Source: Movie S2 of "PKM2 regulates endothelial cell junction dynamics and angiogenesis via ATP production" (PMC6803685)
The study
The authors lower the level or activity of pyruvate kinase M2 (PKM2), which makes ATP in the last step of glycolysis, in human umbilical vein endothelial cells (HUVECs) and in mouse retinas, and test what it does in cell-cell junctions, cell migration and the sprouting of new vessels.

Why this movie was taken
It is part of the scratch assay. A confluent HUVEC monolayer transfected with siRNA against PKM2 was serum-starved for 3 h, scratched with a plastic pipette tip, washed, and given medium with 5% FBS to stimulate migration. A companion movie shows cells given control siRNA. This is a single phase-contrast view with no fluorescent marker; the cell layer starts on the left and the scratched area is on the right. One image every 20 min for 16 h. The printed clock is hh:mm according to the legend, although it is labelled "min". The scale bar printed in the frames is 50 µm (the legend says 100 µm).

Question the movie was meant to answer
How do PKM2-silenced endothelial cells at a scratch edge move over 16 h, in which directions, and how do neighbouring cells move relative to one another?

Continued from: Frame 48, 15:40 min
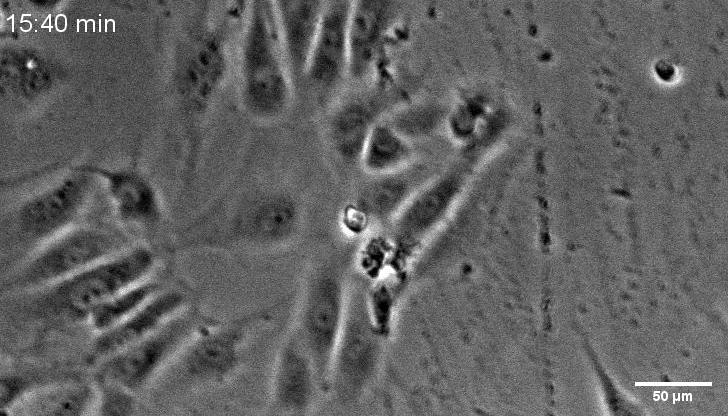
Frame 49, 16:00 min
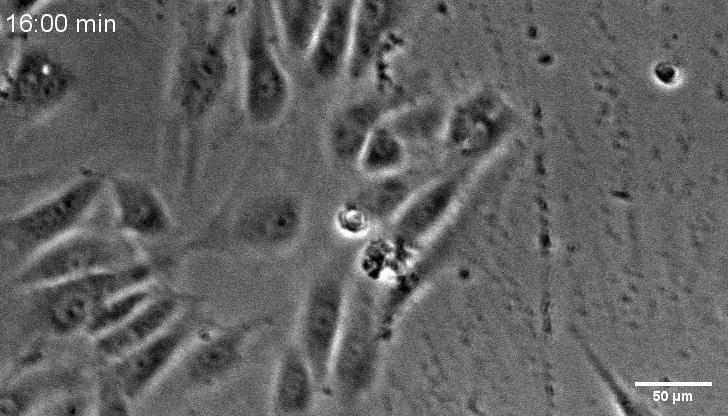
The PKM2-silenced sheet ends the movie still remodelling cell by cell, with no late coordinated advance. Deep in the layer, the dark cell retracts its thin tail within 20 min, leaving a small remnant beside the neighbouring spindle; its body broadens into a wedge and moves about 8 µm, mainly along the wound. In the oblique array, one nucleus still slips roughly 13 µm away from the gap, while a granular cell higher up moves about 10 µm toward it. Rear release and neighbour slippage therefore remain active.

At the front, the upper pair's contracted cell flattens again and a nucleus-like profile reappears, making the early death or division I raised less likely. The dark cell beneath the clump spreads several micrometres gap-ward, leaving granules behind. The isolated migrant's body recedes along the wound, so its thin process is now probably a tail.

Over 16 h, these cells protrude, contract and crawl, but local gains rarely add up to sheet advance. That fits weak coordination, yet only the control can link it to PKM2 loss.

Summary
Endothelial sheets close a wound when edge cells protrude and crawl while junctions pass pull to their followers. Both tasks use ATP, and PKM2 acts at the last ATP-making step of glycolysis. In this PKM2-silenced sheet, the edge cells initially lay packed along the wound, and the first hour went mainly to internal rearrangement. Deep cells then crawled in different directions, leaving long tails (02:00-03:40). The lower sheet drifted wound-ward at about 04:20-05:40, faltered, and partly recovered at about 12:00-13:00. One dark margin cell left at about 05:20, separated from its clump by about 06:40 and crossed the scratch residue. Its body had left view by 13:40, but its processes stayed at the field margin and one re-extended at 14:20. Edge cells spread and contracted repeatedly from 07:40.

Relative to the residue line, the upper front gained up to about 80 µm locally, about 5 µm/h, becoming a loose wedge, whereas the lower edge gained only about 0-10 µm. Advance was real but uneven, averaging about 40 µm.

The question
The PKM2-silenced cells remain motile, but wound-ward movement competes with travel along the wound and away from it. Neighbours often slide antiparallel (03:00, 14:40, 15:40), while shared wound-ward drift is local and temporary (05:00, 12:00). One cell leaves alone (05:20-06:40), and the last frame shows an uneven front with flattened, loosely arranged cells behind it.

The control-siRNA companion movie advances about three times as far, roughly 100-140 µm on average and along the whole edge, with its cells ending in a more continuous oblique array; one control cell also runs ahead of its sheet from about 12:00. The difference is not in speed: patches of both sheets move at about 10-13 µm/h from frame to frame. Nor do short steps separate them clearly, with 39% wound-ward in the silenced field and 44% in the control, and neighbouring patches opposed in 21% and 24%. Antiparallel sliding is therefore not special to PKM2 loss. What differs is how far movement adds up to sustained advance: the silenced sheet gains wound-ward drift at 04:00-08:00 and gives some back at 08:00-12:00. This agrees with the authors' reading of impaired collective migration and with slower scratch closure in other PKM2-silenced HUVECs (PMC6177464), but it is one field per condition. Phase contrast cannot show whether VE-cadherin contacts break, whether ATP is low or how far PKM2 was silenced. In that other study, energy charge did not change significantly, so a whole-cell ATP shortage should not be assumed.

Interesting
1. No clear division was seen in 16 h; the cell that rounded up at 00:40 respread without visible daughters by 01:20. PKM2 knockdown reduced EdU and phospho-histone H3 labelling and arrested HUVECs in G0/G1 elsewhere (PMC6177464). However, none was obvious in the control field either, so starvation, few cells and cells leaving view are enough to explain it. Confidence in a PKM2 link is low. EdU labelling and nuclear-tagged imaging alongside controls would test it.

2. Several cells drew out long, beaded tails that outlasted forward movement (02:00, 03:40, 13:00), sometimes leaving fragments. Rear adhesion release may be slow; the beads could also be migrasomes, vesicles that grow on retraction fibres and are left when these break (PMC5674152). I am confident of the tails, not of their nature or a PKM2 link. Tail lifetimes in control and rescued cells, with paxillin, myosin and tetraspanin-4 reporters, would test it.

3. The isolated cell repeatedly lost and regained polarity (09:20-12:00) and travelled largely along the scratch. Scraped residue may guide it, or loss of neighbours may destabilise its front. Confidence is moderate for the behaviour, low for the cause. Barrier-made gaps without scratches, and sparse control and silenced cells with a Rac1 sensor, would separate these.

